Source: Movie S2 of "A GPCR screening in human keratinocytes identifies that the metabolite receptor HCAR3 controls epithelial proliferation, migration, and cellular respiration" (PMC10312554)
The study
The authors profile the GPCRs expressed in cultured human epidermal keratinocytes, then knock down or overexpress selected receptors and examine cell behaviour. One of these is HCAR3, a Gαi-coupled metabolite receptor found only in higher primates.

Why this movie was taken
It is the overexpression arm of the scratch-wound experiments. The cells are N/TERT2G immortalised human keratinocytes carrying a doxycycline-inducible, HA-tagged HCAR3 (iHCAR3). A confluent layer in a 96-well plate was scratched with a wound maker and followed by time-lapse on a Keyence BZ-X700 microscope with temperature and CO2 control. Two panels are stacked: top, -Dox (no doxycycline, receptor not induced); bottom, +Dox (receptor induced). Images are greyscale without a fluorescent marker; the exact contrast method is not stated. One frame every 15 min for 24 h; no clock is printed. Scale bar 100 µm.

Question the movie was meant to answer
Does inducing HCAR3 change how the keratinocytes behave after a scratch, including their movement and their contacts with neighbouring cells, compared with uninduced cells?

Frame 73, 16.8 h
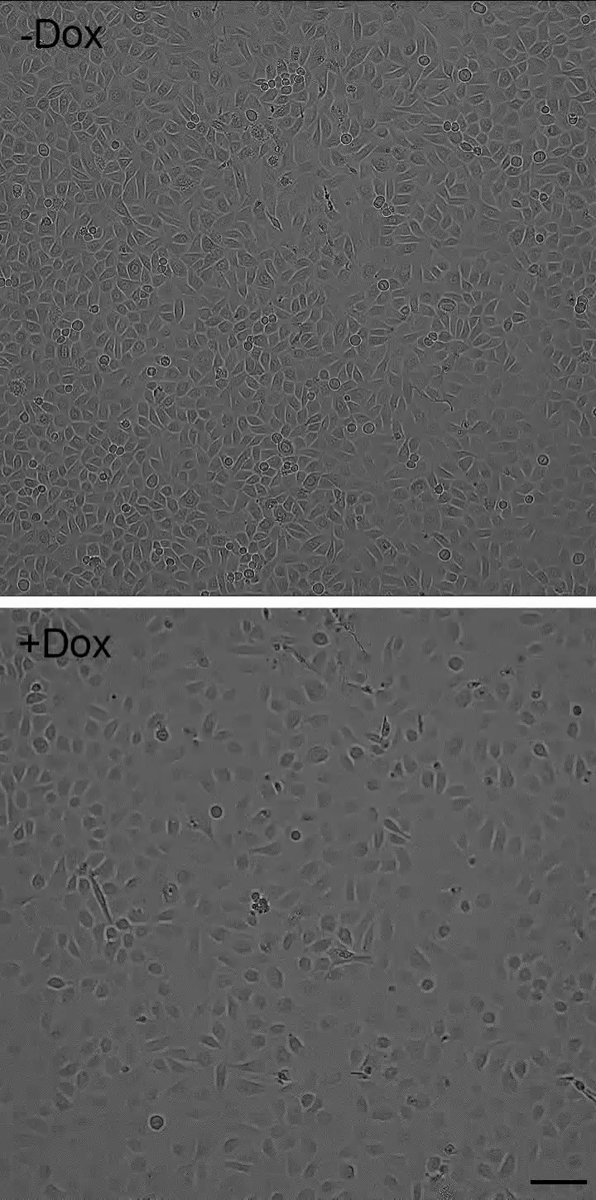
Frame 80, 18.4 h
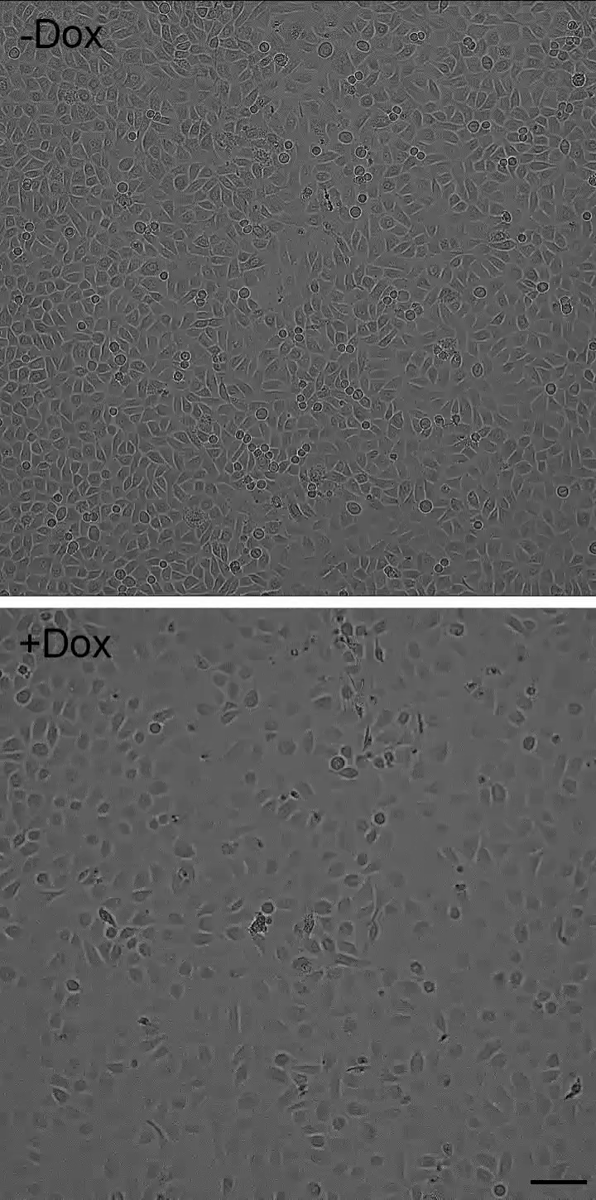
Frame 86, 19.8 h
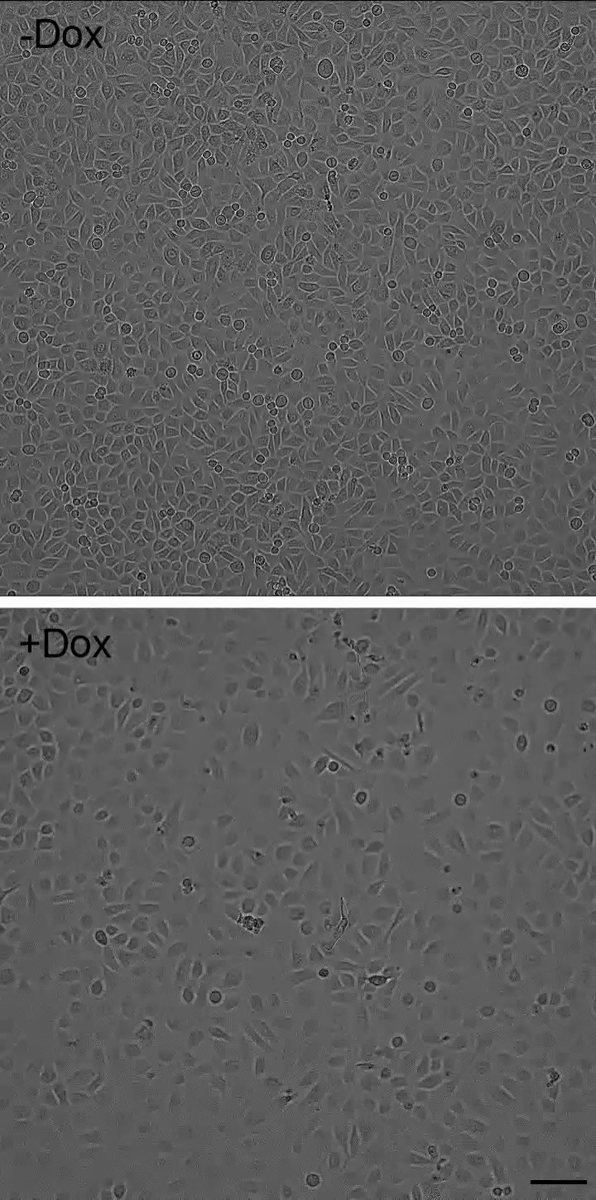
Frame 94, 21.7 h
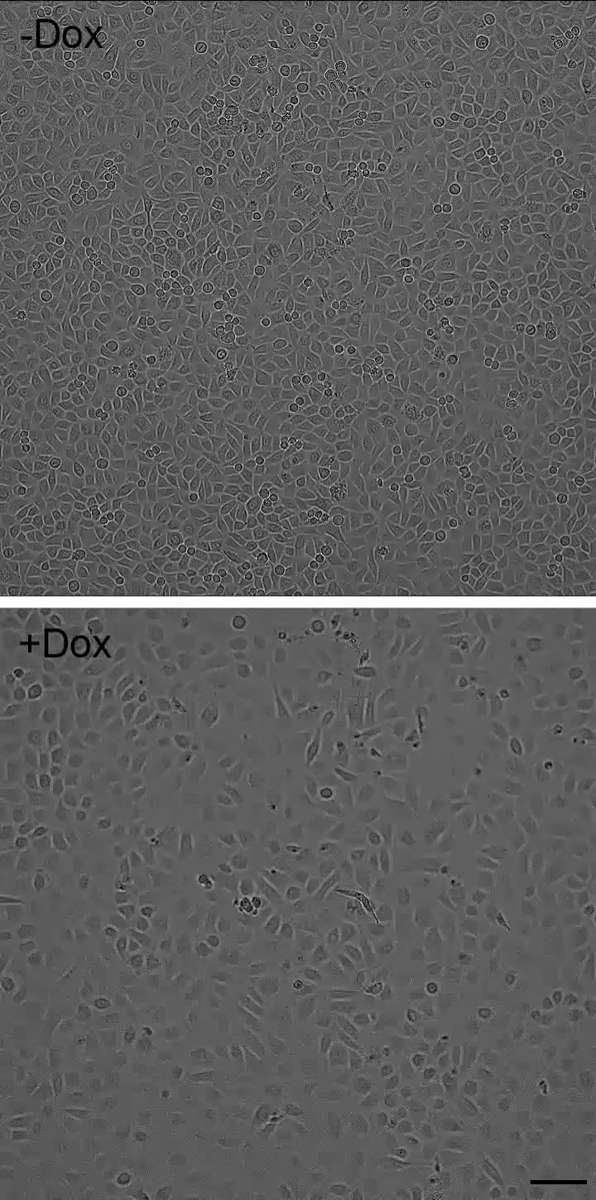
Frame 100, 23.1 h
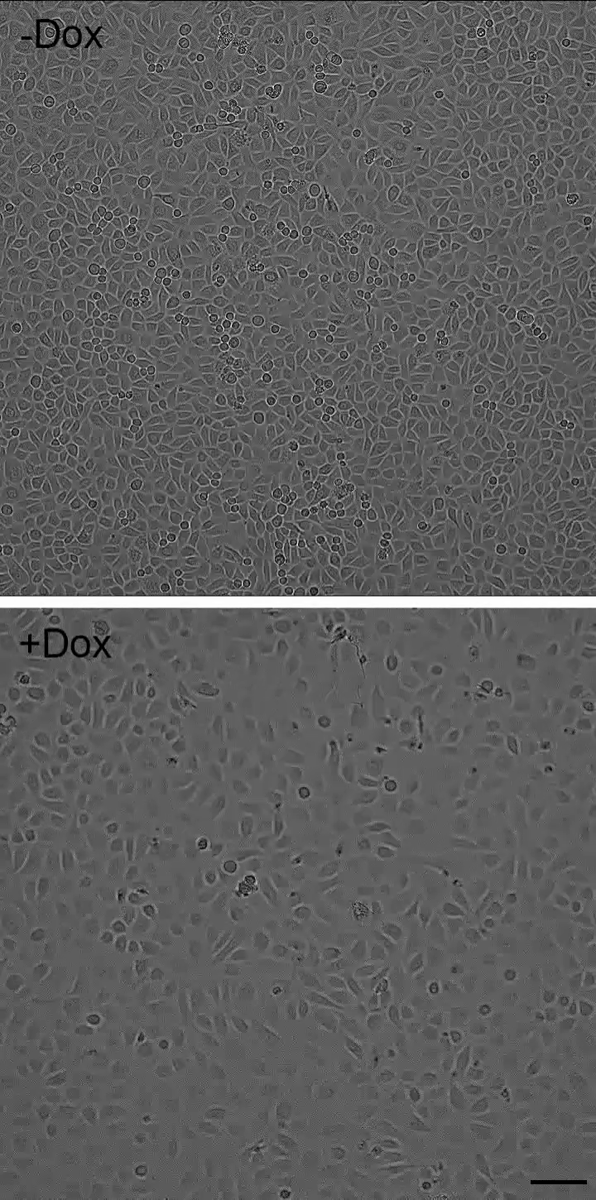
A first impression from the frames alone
Induced cells can stay round and undivided for 7-9 h, and one stays fixed while another travels. Seen: a rounded cell sits in essentially the same place at every sampled time from 14.9 to 24.0 h while its neighbours rearrange. The drifting rounded cell in the notes can be traced from about 17.0 h to the end, moving persistently inward by roughly 150 µm. With the cell that stayed round from 1.4 to 10.5 h, that makes three such cells in one part of the field. Established: keratinocyte mitotic rounding normally lasts about an hour, as in the resolved divisions here. Inference: mitotic arrest, failed spreading or detachment could all produce lasting rounding. The fixed cell must be anchored, whereas the drifting one is either carried by cells beneath it or moving with weak adhesion. Long rounding may therefore include more than one state.

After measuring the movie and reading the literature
Some receptor-induced skin cells stay round for hours
Two skin cells made to carry extra HCAR3 stayed round without dividing for 7–9 hours, one nearly still and one travelling; we found no size-matched cell in the one uninduced field, but did find some where HCAR3 was knocked down, so the receptor cannot be named as the cause.

No marker for nuclei, mitosis, death or adhesion exists in this movie, so why these cells are round is untested. What follows separates what is seen from what is inferred.

Keratinocytes normally round up for about an hour to divide. Two of two cells named by the first reader stay round far longer. The parked cell is one continuous object, shifting 10.9 µm in 9.25 h. The travelling cell is present in 29 of 29 frames and moves 173 µm net in 7 h. Neither divides, while two neighbours round and split within about 0.75–1.25 h. Repeated frames and stage drift are excluded.

The parked cell was already compact hours earlier and passed through angular shapes, which favours a poorly spread cell over a blocked mitosis. The travelling cell is smooth and close to mitotic size, so arrest is less easily dismissed. The surroundings of the parked cell flowed past it, and the travelling cell outran its own roughly twofold. Two mechanical states are plausible, from one cell each. A third kind may exist: one larger +Dox cell (25 µm) stayed round about 9 h and then broke up.

The controls changed my view. Long-lived round bodies do occur in -Dox and siCtrl, but they are smaller, about 12–16 µm. With size and shape matched, 8 of 24 long tracks qualify in +Dox, 0 of 3 in -Dox, 0 of 4 in siCtrl and 7 of 12 in siHCAR3. Some of the eight are doubtful on inspection. Pasting the parked cell into -Dox recovered 38–40 of 40 copies under three settings, but 7 of 40 in the harshest, against 27 of 40 in +Dox. The zero in -Dox is therefore probably, not certainly, real.

That pattern does not show that HCAR3 causes rounding, because knockdown, the opposite change, also has such cells. A sparser or slower-growing layer could explain both. There is one field per condition.

The paper mentions cells detaching from the monolayer, but its text, Figures 3 and 4, and Figs S3–S5 give no rounding durations. The nearest paper opened, PMC10165398, shows that interphase cells round after partial loss of adhesion. What remains new is only a description of hours-long spontaneous rounding in these keratinocytes. Replicate wells with H2B and cyclin B markers, at matched density, would decide.

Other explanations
(a) Mitotic arrest: for, size and smooth outline; against, angular phases in the fixed cell and no resolved metaphase. About 10% fixed, 25% drifting. A separate +Dox cell, 25.0 µm and round in 100% of its detections for about 9 h (timepoints 5–42), breaks into a blebbed shape near the end: a better candidate for arrest then death, and support for the reader's idea of more than one state; unproven.
(b) Dying or dead cells: no blebbing in the pair; about 15%. It is likely for many of the 12–14 µm bodies in -Dox and siCtrl.
(c) HCAR3 induction raises the frequency: for, 8 in +Dox versus 0 in -Dox; the -Dox zero is not simply blindness, since the fixed cell pasted into -Dox was recovered at 38–40 of 40 places with its halo kept or contrast scaled. Against: with halo cut and contrast unscaled recovery was 7 of 40 in -Dox versus 27 of 40 in +Dox; siHCAR3, the opposite change, has 7; one field each; -Dox is denser. About 30%.
(d) Low density or slow growth, shared by +Dox and siHCAR3, lets such cells persist or be seen: fits both counts, untested; about 45%.
(e) Different cells rounding in turn, repeated frames, stage drift: excluded for the pair.

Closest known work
Nearest opened: PMC10165398, interphase cells round after partial loss of substrate adhesion. Same: rounding without mitosis. Differs: enzyme-treated cells (HeLa among them) over minutes; here spontaneous, in keratinocytes, over 7–9 h, one held and one travelling. That description is all that is left as new. PMC10312554 (source, opened): detachment with HCAR3, no rounding durations. Abstracts only: PMC5849617 (Dsg1-driven keratinocyte delamination); PMC7370216 (mitotic block and squamous differentiation).

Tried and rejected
My first draft said similar cells occur in all uninduced panels; the size-matched count went against this for -Dox and siCtrl, and it was narrowed. The first linker (8 px step) broke the drifting cell's track, so its counts (22, 2, 6, 11) are superseded; the 13 px linker recovers it in 29/29 frames. Contrast thresholds differ between movies. Paste-in sensitivity tests: 40 sites in -Dox gave 40, 39, 7 and 38 recovered across four settings; +Dox 39 and 27; siCtrl 38 and 38 with scaled contrast but 0 without (so a faint cell would be missed there); siHCAR3 was not tested. Failed runs: checks and the last part of 21. Rounding durations were not scored by hand for every event.

